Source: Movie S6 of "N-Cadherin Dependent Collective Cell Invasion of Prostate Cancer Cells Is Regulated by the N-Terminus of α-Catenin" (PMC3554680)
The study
The authors grow PC3 cells, a human line from a bone metastasis of prostate cancer, inside soft 3D Matrigel, film them live, and alter cadherin-complex proteins to test what these do in cell-cell contact and movement.

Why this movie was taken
It belongs to the experiment that perturbs N-cadherin function. The PC3 cells stably express the N-cadherin cytoplasmic domain (N-cyto), targeted to the membrane by a Lyn kinase sequence and fused to tandem dimer Tomato. Several populations with different N-cyto levels were made; the caption does not say which one is filmed. Single panel, greyscale transmitted-light view; no fluorescence colour is shown. Cells were filmed after two to three days in Matrigel. The printed clock (hour:min) runs from 00:00 to 07:00 over 43 frames, 10 min apart. Scale bar 20 µm.

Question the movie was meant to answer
What shape do N-cyto-expressing PC3 cells and cell groups take in 3D Matrigel, and do they move or change over several hours?

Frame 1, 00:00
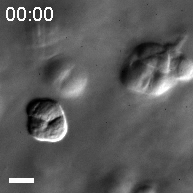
These PC3 cells live inside a soft basement-membrane gel, gripping its laminin-rich matrix mainly through integrins and one another through cadherins. N-cadherin normally binds its partner on the neighbouring cell outside, while its cytoplasmic tail holds p120- and β-catenin; β-catenin recruits α-catenin, which couples the contact to actin. The N-cyto construct places that tail at the membrane without the adhesive ectodomain, so it probably competes with endogenous cadherins for catenins and weakens junctions; in MDCK cells, tagged cadherin tails without a membrane anchor displaced endogenous E-cadherin from the surface and made the sheets fall apart [PMC4133371]. It could also carry catenin signalling to membrane away from contacts. The experiment asks whether cells then stay grouped, scatter or invade.

At the start, the cells still form compact groups despite N-cyto. The sharply focused group, about 34 µm across, has a smooth, rounded outline with internal clefts that are probably cell borders, suggesting a few tightly packed cells pulled together by adhesion and cortical tension. The larger neighbouring group is lobed, with several clefts and a rounded cell at its side, and it extends a tapering protrusion roughly 15 µm into the gel, probably actin-driven probing of the matrix. Other cells lie at different depths. Transmitted light cannot show N-cyto level or junction composition, and one frame cannot tell whether the protrusion is advancing or the lobed group is assembling or loosening.

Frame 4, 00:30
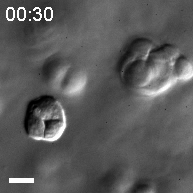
The larger group is actively remodelling: it probes the gel and then pulls back, without yet scattering. Its protrusion first swings sideways and lengthens past the small round cell by 00:10, but is gone by 00:20, so it was not the start of steady invasion. Losing it within one 10-min interval suggests failed matrix anchorage followed by actomyosin retraction, although it could have tilted out of focus. The lobes become rounder as it disappears and a notch opens between two of them, which fits rising cortical tension over contacts too weak to flatten the cells together. N-cyto could contribute, but without a control this is a guess. The side cell stays attached.

The compact group probably turns slightly as a unit while its cells also shift against one another. The granular surface on every side moves the same way round by roughly 10-15°, most clearly between 00:10 and 00:20. Yet two borders around one wedge-shaped cell turn in opposite directions to form a near right angle, and the outline becomes more peaked, so sliding is added to the turning, and a focal change may contribute. Contacts are therefore mobile, yet the group holds together.

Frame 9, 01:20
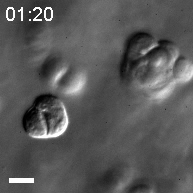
The larger group keeps probing the gel from one place, the lobe beside the attached round cell, without gaining ground. A thin protrusion of roughly 10-15 µm is out at 00:40, gone by 00:50, back but shorter at 01:00 and withdrawn again by 01:10. Its return at the same corner favours real extension and retraction over the earlier idea of tilting out of focus. One cell there probably keeps polymerising actin outward, but its adhesions fail to hold against actomyosin pull.

Inside the group, cells also change neighbours or depth: the rounded lower lobe at 00:30 loses its outline as the upper cell comes to occupy more of that flank, and the cleft between upper lobes lengthens. In the compact group, the near-right-angle border breaks up, the base flattens and a shoulder notch appears, so its cells still slide and bulge. Contacts thus look remodelable but cohesive: no cell leaves, and neither group clearly migrates. Whether N-cyto loosens them remains untested here.

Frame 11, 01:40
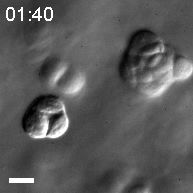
Cells in both groups keep rearranging against one another while the groups stay together. In the compact group, the shoulder notch closes by 01:30 as a border appears across the right-hand side; by 01:40 it meets the steeper border in a T, outlining at least three cells. The lower right cell rounds up and the base and flank indent where borders reach the surface, as expected if cortical tension pulls each cell toward a sphere while adhesion holds the junction. Cytokinesis could also add a border, but no mitotic rounding preceded it and a similar angled border was present at 00:30, so sliding or tilting cells are likelier.

In the larger group, the wide cleft narrows to a thin line by 01:30, and by 01:40 several fine borders cross the interior while the outer notch fills in. Cells are probably closing gaps and overlapping in depth, although refocusing may expose some borders. The side cell stays attached, and no new protrusion appears. This argues against progressive loosening so far.

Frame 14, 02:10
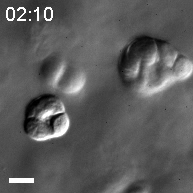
The cells of the larger group are repacking into a more compact body. The upper cell rounds up by 02:00, then sinks several micrometres toward the interior by 02:10. Beside it, a neighbour spreads along the surface, emerging as a small tip at 02:00 and bridging the notch at 02:10, while a thin rim appears around the sinking cell's outer side. Cortical tension probably draws the cell inward as neighbours spread over it. The side cell's lower notch also smooths out, which fits a broadening contact. The fine interior borders at 01:40 have gone, so they were probably overlapping cell edges rather than stable junctions.

In the compact group, the upright border bows around the lower right cell, a border appears on the opposite flank, and the basal notch fills in. The nearby blurred pair barely changes, which argues against a general focus shift. Junctions still yield without releasing cells; N-cyto's contribution remains unresolved.

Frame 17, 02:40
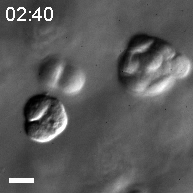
The cells of the compact group have quickly erased the boundary around the lower right cell. It holds through 02:20, breaks up by 02:30, and by 02:40 a continuous granular surface covers that side and the notch has smoothed out. A neighbour has probably spread over the contact, or that cell has slid in depth; fusion is possible but nothing here supports it. The opposite border persists and its notch deepens, while the oblique border shifts about 5 µm toward it. Part of this could be rolling of the group, although the lost border faded roughly in place.

In the larger group, the sinking cell's round outline shrinks at 02:20 and then disappears, leaving an angled border beneath an upper cap, so neighbours have probably closed over it. A new cleft sets off a lobe on the lower flank. The side cell rounds up and its lower notch reopens, so the broader contact inferred at 02:10 was temporary. It remains attached: contacts turn over within tens of minutes, without scattering.

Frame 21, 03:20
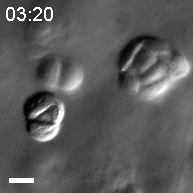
The compact group's cells are pulling back into separate rounded units that stay joined. By 02:50 a thin border crosses the surface that was continuous at 02:40, running from the existing flank notch to the opposite side. It deepens, and from 03:00 the outline pinches where it emerges, setting off a rounded lower cell. This weakens the fusion idea from 02:40: a neighbour's thin overlap has probably withdrawn, or the lower cell has slid back into view. Cytokinesis is less likely without visible mitotic rounding. Meanwhile the oblique border tilts flatter, and by 03:20 a wedge-shaped cell is enclosed on its outer side, probably by a neighbour spreading around it.

In the larger group, the angled border dissolves by 03:00, then one long, straight border sharpens as the outline rounds, consistent with cells flattening along a tensioned contact. The side cell stays round until 03:10, then its lower notch fills and it merges smoothly with the flank, broadening contact again. Cohesion persists while individual contacts change.

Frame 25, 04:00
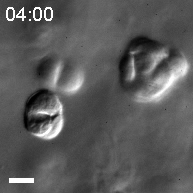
The cells of both groups go on exchanging contacts, and neither group separates. In the larger group, the long tensioned border turns steadily through roughly 35-40°, shortens by about a quarter and pulls away from the surface. From 03:40 a short branch grows at its upper end, so a three-cell junction probably now lies there as a neighbour slides over the top. The fine borders on the lower flank fade, and the side cell blends into a smooth flank while keeping its upper cleft, which suggests that it is flattening against the group. The group's area in this plane does not shrink, so its cells are rearranging more than compacting.

In the compact group, the wedge-shaped cell narrows until the borders above and below it nearly meet at 03:50. These borders turn toward each other: the upper one flattens, while the outer end of the lower one climbs about 40° around the flank as the cell beneath it moves up. The wedge cell was probably squeezed out of this plane, letting its neighbours come together. The outer pinch fills in, so the rounding into separate units at 03:20 was temporary, and a curved border now outlines overlap in the lower part. Opposite turning within one group argues against shared gel movement or rotation of the group as a block. No cell leaves.

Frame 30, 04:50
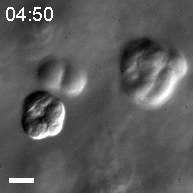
One cell of the compact group appears to be creeping around its neighbours, and the contacts are rebuilt within about half an hour. The long border across the middle kinks at 04:20 and breaks up by 04:30, and its outer arm swings up, carrying its outer end roughly 55-60° around the group by 04:50. The lower border shifts the same way as its basal notch deepens, so the cell between them, on the right-hand flank, is probably advancing. By 04:40 several borders converge near the centre, suggesting that four or so cells now meet there. The group does not turn as a block: the far flank stays nearly in place and a new fine border appears there at 04:50, so sliding past neighbours explains more than rotation.

In the larger group, the tensioned border and its branch become irregular by 04:30. A long cleft then deepens from 04:40, setting off an elongated cell along the lower flank, while the side cell rounds up and its lower notch reopens. The flattening inferred at 04:00 was therefore temporary. Some blurring suggests movement in depth. No cell leaves, and no invasive protrusion forms.

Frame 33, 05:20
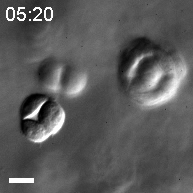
The cells of both groups sort their tangled contacts into a few clear ones. In the compact group, the several borders meeting near the centre at 04:50 reduce by 05:10 to a sharp wedge where three rounded cells face one another. Cortical tension has probably rounded these cells, leaving either a small gap or a steep cell shoulder at their junction. The boundary between the lower and right cells shows at 05:10 but is covered or lost by 05:20, while tiny spikes appear along the base, perhaps filopodia or retraction fibres.

In the larger group, broken border fragments join into one arc by 05:10, which lengthens over the top of an inner rounded cell. The long lower cleft shortens and curves around that cell's other side, and the side cell's upper notch fills in, so neighbours are probably spreading around the inner cell. A slight focus change may sharpen some borders, but not reshape them this way. Cohesion holds, with no scattering.

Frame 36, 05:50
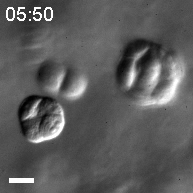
The compact group's cells close over the recess where three of them faced one another, and settle into a four-cell arrangement. The recess holds its shape until 05:30. By 05:40 granular cell surface intrudes from the upper right side, and by 05:50 only a narrow strip of the recess remains. A neighbour has probably spread or slid across it, perhaps rising from another depth. The boundary between the lower and right cells reappears, and a new border runs from the centre to the far flank, so the continuous surface at 05:20 was probably overlap, not lost separation. The basal spikes are gone by 05:30 and the base smooths, so they did not seed invasion.

In the larger group, the arc over the inner cell straightens and forks by 05:40, suggesting a three-cell junction, while the inner cell elongates alongside its neighbours. The border between the nearby pair also tilts, but the two stay joined. Contacts keep turning over without any cell leaving.

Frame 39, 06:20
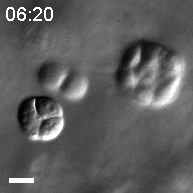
The compact group's cells simplify their contacts again: the four-cell arrangement at 05:50 was not a settled state, and three cells now dominate this plane. The oblique upper contact steepens by 06:00 and by 06:20 is thin and nearly upright, while the border to the far flank disappears and continuous granular surface covers that side. One cell has probably spread over its neighbour there, or displaced it in depth. The border between the two right-hand cells stays close to its earlier angle and sharpens, which favours local sliding over rotation of the whole group.

In the larger group, the upper contact also steepens as its lower arm shortens. The inner cell's smooth flank breaks into irregular borders, probably from neighbours overlapping it. The lower cleft reaches the surface by 06:10, setting off an elongated cell that remains attached. The nearby pair's border tilts the opposite way, arguing against shared gel movement. Neither group scatters or sends out an invasive protrusion.

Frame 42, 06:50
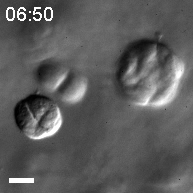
Part of the compact group turns while its contacts remodel, but the group does not rotate as a block. The upper contact bends by 06:30 and tilts, and the right-hand contact breaks up and re-forms steeper; both turn the same way by roughly 30°, making a V by 06:50. The rim on the upper contact's side follows by about 15-20°, whereas the opposite, lower rim barely moves and its border fades. Cells on one side are therefore probably sliding around the others, with some overlap or shift in depth. The nearby pair's border turns the opposite way by about 10°, arguing against gel movement.

Both groups resume probing the gel. In the larger one, a small tip emerges by 06:30 where an internal border meets the surface, extends as a thin process by 06:40 and reaches about 8 µm by 06:50, probably actin-driven; a tiny tip also emerges from the compact group facing the pair. Neither yet shows invasion. The larger group's inner contacts curve and its lower cleft becomes less distinct, while the side cell bulges but stays attached.

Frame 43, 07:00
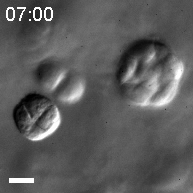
The compact group's cells have lined up along one long, straight contact, and the turning inferred at 06:50 has not continued. The right-hand border lengthens markedly, to about 25-30 µm, running nearly from surface to surface, while the contact meeting it from the other side keeps its angle. Cells on either side have probably pressed together under tension, or slid in depth to expose more of the interface. A fine border crosses the lower right side, so the fading there at 06:50 was probably overlap rather than loss of separation.

Both probes have been lost within 10 min. The compact group's tip is gone, and only a faint blur remains where the larger group's 8 µm process stood, so that process has withdrawn or moved out of focus; weak anchorage would explain a withdrawal. The larger group's inner borders fragment and shift, but the side cell remains attached.

Over seven hours, these N-cyto cells stay in rounded, cohesive groups, remodelling contacts without scattering or sustained invasion. Without a matched control or known expression level, the movie cannot assign this behaviour to N-cyto.

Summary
PC3 cells in Matrigel balance adhesion to neighbours, cortical tension and grip on the matrix. N-cyto probably competes for catenins that link cadherins to actin, yet the groups in view stay cohesive for seven hours. At 00:00 the larger group is lobed, with a protrusion of about 15 µm and a round cell at its side. The protrusion is gone by 00:20, and a thinner one extends and withdraws repeatedly until 01:10, probably because matrix anchorage fails. The group then rounds up: its upper cell sinks inward around 02:10, and the side cell blends into the flank by 04:00. That cell partly rounds up again later, but at 07:00 is only a bulge on a nearly circular group. The compact group keeps its rounded form while its internal borders change, from a T at 01:40 to four cells at 05:50 and one long contact at 07:00; from 03:00 one contact sweeps about half-way around it. A last 8 µm process leaves only a blur by 07:00.

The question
Partly answered. The N-cyto-expressing cells form rounded, multicellular groups that remain together from 00:00 to 07:00. They are active inside: the frames at 01:40, 04:00, 05:50 and 07:00 each show a different border pattern in the compact group, while the larger group goes from lobed to round. Net travel is small; the compact group shifts only about 8 µm, and the nearby pair shifts partly the same way, so drift may contribute. No cell visibly leaves and no protrusion lasts. In the paper's movie of PC3 cells without a stated perturbation (Movie S2), by contrast, elongated cells push a strand forward by roughly 55 µm in four hours, and Movie S7 (N-cadherin knockdown) shows long processes and few rounded groups. That contrast fits N-cyto suppressing outward migration, but each is one field. One focal plane cannot exclude escape in depth. Without matched fields, a known N-cyto level or labelled junctions, the movie cannot show that N-cyto causes this behaviour.

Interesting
1. In the compact group, the outer end of what is probably one contact travels about 190° in one direction between 03:00 and 07:00, fastest before 05:10 and nearly pausing until 06:20. The rest of the group does not keep pace, so a cell creeping around its neighbours fits better than rotation as a block. In laminin-rich gel, non-malignant breast cells rotate coherently in small clusters and malignant ones do not [PMC5862525]. The sweep is clear, the contact's identity through 04:30 less so. Tracking labelled nuclei in 3D would separate creeping from rotation.

2. The larger group repeatedly probes from one place, beside the side cell, between 00:00 and 01:10. One cell may have persistent Rac or actin activity but weak matrix adhesion. Recurrence is clear, the cause a guess. Live actin and paxillin imaging, with integrin or myosin inhibition, would test it.

3. The larger group becomes rounder as it partly takes in the side cell, resembling a fluid drop rounding under surface tension. It does not shrink: its outline in this plane grows by about a fifth from 02:00 to 07:00, so spreading, growth or tilting may add to the rounding. The mechanism is uncertain. Volumetric imaging, myosin inhibition and α-catenin depletion across N-cyto levels would show whether tension and cadherin coupling drive it.

